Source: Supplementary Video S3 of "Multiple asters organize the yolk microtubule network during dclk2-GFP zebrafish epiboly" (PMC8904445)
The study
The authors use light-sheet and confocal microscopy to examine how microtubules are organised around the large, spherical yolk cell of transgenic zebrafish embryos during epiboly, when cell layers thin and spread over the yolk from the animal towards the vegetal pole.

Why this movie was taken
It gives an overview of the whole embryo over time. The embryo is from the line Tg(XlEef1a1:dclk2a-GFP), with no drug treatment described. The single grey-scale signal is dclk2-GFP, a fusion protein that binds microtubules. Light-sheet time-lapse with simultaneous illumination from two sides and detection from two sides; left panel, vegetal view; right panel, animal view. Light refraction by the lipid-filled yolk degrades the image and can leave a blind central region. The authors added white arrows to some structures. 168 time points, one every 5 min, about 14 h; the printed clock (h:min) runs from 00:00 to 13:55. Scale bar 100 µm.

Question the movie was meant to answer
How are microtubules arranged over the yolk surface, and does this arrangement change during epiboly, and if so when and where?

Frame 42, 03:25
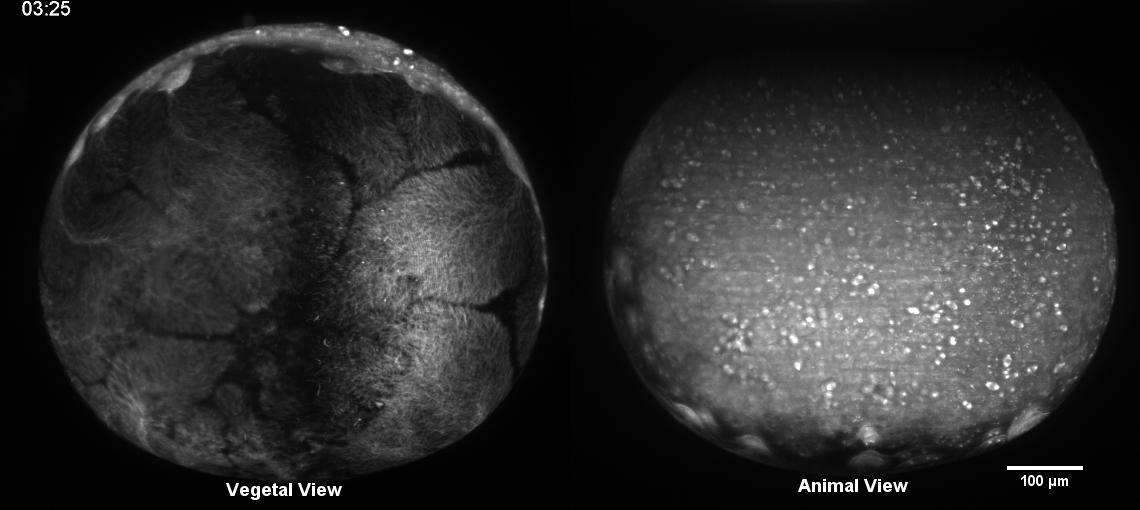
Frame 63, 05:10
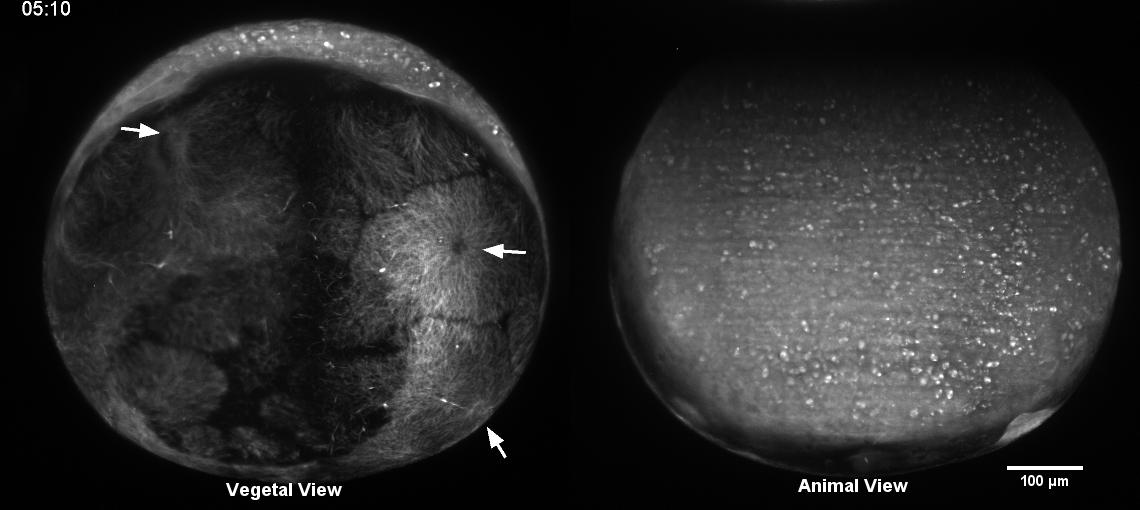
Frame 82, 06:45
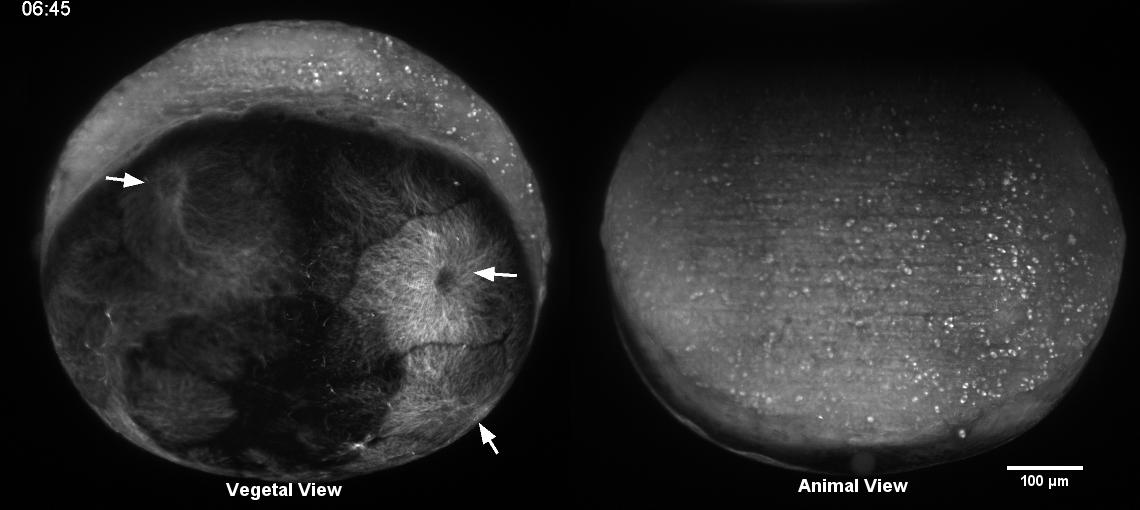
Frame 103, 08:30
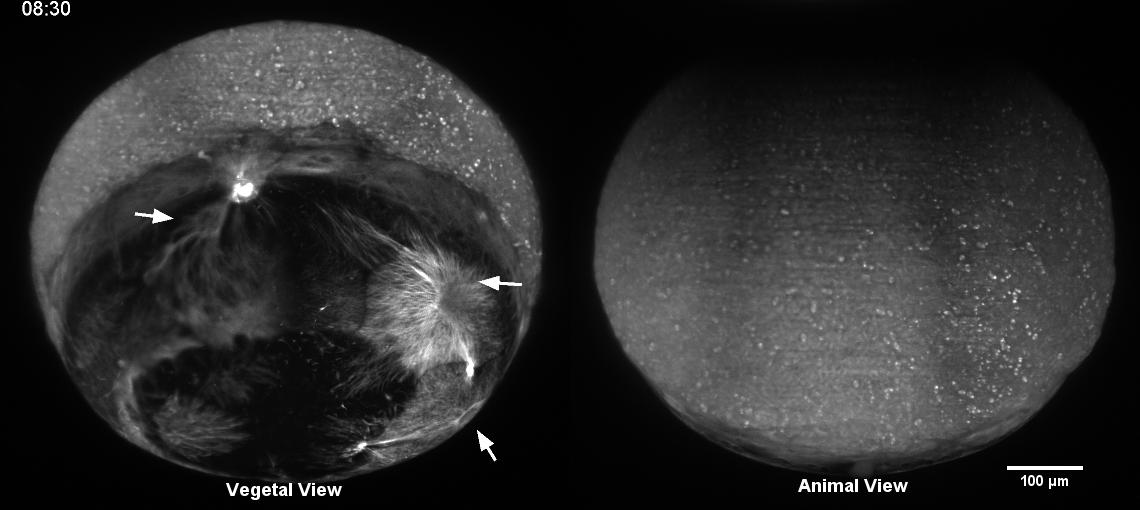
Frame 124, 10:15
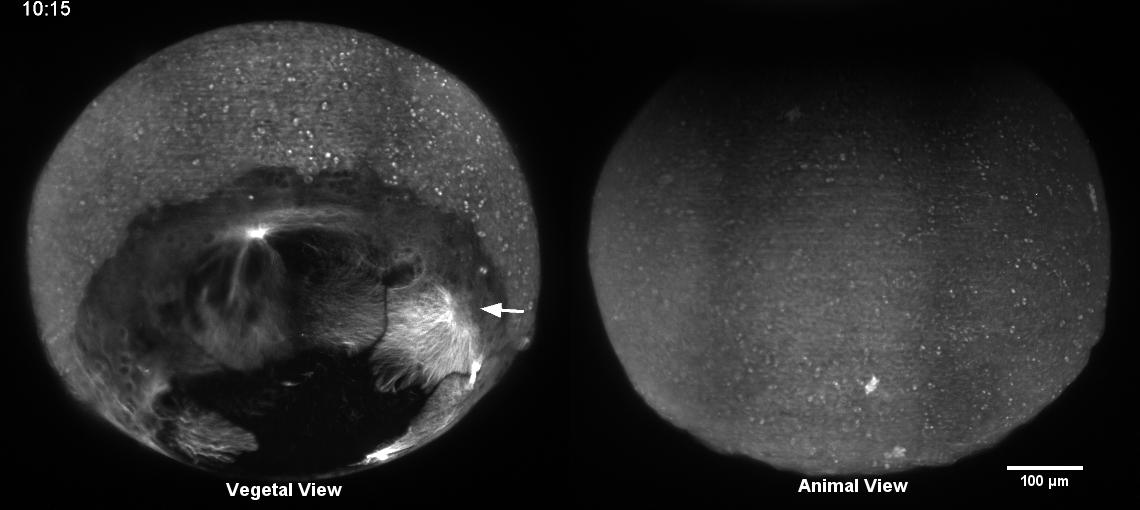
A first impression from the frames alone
A radial microtubule array forms far from the cell margin, keeps its form for over four hours, and its centre sinks into the yolk. Frames: a combed mesh becomes a radial array around a dark centre by 05:10. It moves vegetally as a unit and is recognisable until about 09:40. Notes from depth views of the same array report an inward dent by 04:55. Established: the exposed yolk cytoplasmic layer is nucleus-free, so a centrosome is not expected there. Inference: this may be an acentrosomal organising centre, fibres gathered by minus-end motors, or an inward cortical flow or endocytic site that pulls the cortex down. Stabilisation by the label could exaggerate it.

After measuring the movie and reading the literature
Known microtubule aster bulging into zebrafish yolk
In this labelled zebrafish embryo a star-shaped microtubule array forms in nucleus-free cytoplasm and its underside bulges into the yolk, but the source paper already reports this, traces it to excess of the label protein, and finds none in 15 wild-type embryos.

What is untested comes first. Comet polarity, motors, membrane position and unlabelled embryos cannot be examined in these one-channel movies, and I measured one array in one embryo.

The yolk's outer cytoplasm starts as a combed microtubule mesh. From about 05:00 its brightest domain becomes a star around a dark centre: radial order exceeds the best control site in 12 of 12 samples between frames 61 and 116, the last only marginally. The star is real and lasts about four hours. Its form is not constant: the core darkens until about frame 92, then fills as fibres bundle, which matches the authors' account of arrays near the advancing margin. Its downward motion is not its own: 7 of 7 other landmarks also move down, most simply because the yolk surface turns in view. The authors call formed asters 'quasi-static'.

Video S4 shows the same array in section. The inner face of the microtubule layer moves from about 2 to 16 um inward in two hours. Over the dent the outer edge stays within 1.7 um of the flanks in 14 of 14 frames, never sunk more than 0.2 um, though it was 0.8-2.1 um inward in the first eight frames. Two published sections also show two layers round a pocket. A lens of cytoplasm bulging into yolk is therefore somewhat likelier than a pulled-in cortex. Blur from the flanks is not excluded, and the authors describe a membrane depression. Whether bulge or star comes first is unresolved.

The reader's main question is answered in print. Asters lack DAPI signal, cores carry tagged gamma-tubulin, and EB3 comets lie mainly at the periphery, so 'acentrosomal organising centre' is supported. Polarity and motors remain open. The reader's caution about the label is decisive: 0 of 15 stained wild-type embryos show asters, whereas label overexpression or Taxol induces them. The array is a property of this line, not of normal yolk. Endocytic sinking has no positive evidence here.

Such arrays appear in 5 of 5 other movies, one of which is this same array; all are labelled embryos, so they test repetition, not specificity.

The paper reports the finding as its main result, with this embryo in Fig. 3A-D and this array in Fig. S5. What remains is one unremarked detail, the level outer layer, needing a membrane label and more arrays.

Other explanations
1) Stray nucleus or centrosome: 0.03. For: shape. Against: no DAPI in asters; no centriole marker was used, so a DNA-free centriole is not excluded.
2) Inward cortical flow or endocytic pit drawing the outer cortex down: 0.15. For: authors write 'membrane depression' and 'plasma membrane deformations', with bright-field rings; outer edge 0.8-2.1 um inward in S4 frames 1-8. Against: level in frames 13-26; landmarks move with the core, not towards it.
3) Motor gathering of stabilised fibres: 0.3 as a contributor. For: Taxol alone makes asters; a disordered disc precedes the star in S5; ciliobrevin D disturbs asters in dclk2-GFP oocytes. Against: gamma-tubulin at cores; no motor test in the yolk.
4) Plus-ends-in aster as in frog extract: 0.1. For: diffuse EB3 in the core. Against: comets mainly at the periphery; polarity unmeasured.
5) Optical artefact: 0.01. Against: confocal repeats and section view.

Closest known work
PMC8904445 (source, opened): same embryo, array and dent, same overexpression explanation; differs only in calling the dent a membrane depression. What is left as new is the level outer layer over the dent, one timed array.
PMC10284390 (opened by keyword): asters in dclk2-GFP zebrafish oocytes, with ciliobrevin effects; different stage, bulk ooplasm.
PMC12516129 (opened by keyword): acentrosomal plus-ends-in asters in Xenopus extract, not needing dynein.
PMC12132318 (opened by keyword): yolk microtubules in wild type and dachsous mutants; no aster in the returned passages.
PMC8585776, PMC12912265 (abstract openings only): yolk-membrane endocytosis/macropinocytosis in epiboly; no asters mentioned there.

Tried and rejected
A check printed nothing; replaced by a check. First dent fit was unstable (80 um at S4 frame 1) and also gave contrary outer-edge offsets of -11 to -17 um in frames 13-25, because its edge-linking stopped at the inner wall across the dim gap; checks measure each face separately. A check is trusted to S4 frame 25 only (frame 28 gave 30.6 um; no usable fit for most later frames), so later filling is by eye. My earlier statements that frames 51 and 56 both fell below the best control, and that the bulge came before or with the star, are withdrawn: frame 51 is marginally above. Middle S4 registrations not used. Margin and bounding-box readout in a check uninformative. No search hit showed such asters in unlabelled wild-type yolk (openly licensed papers only).

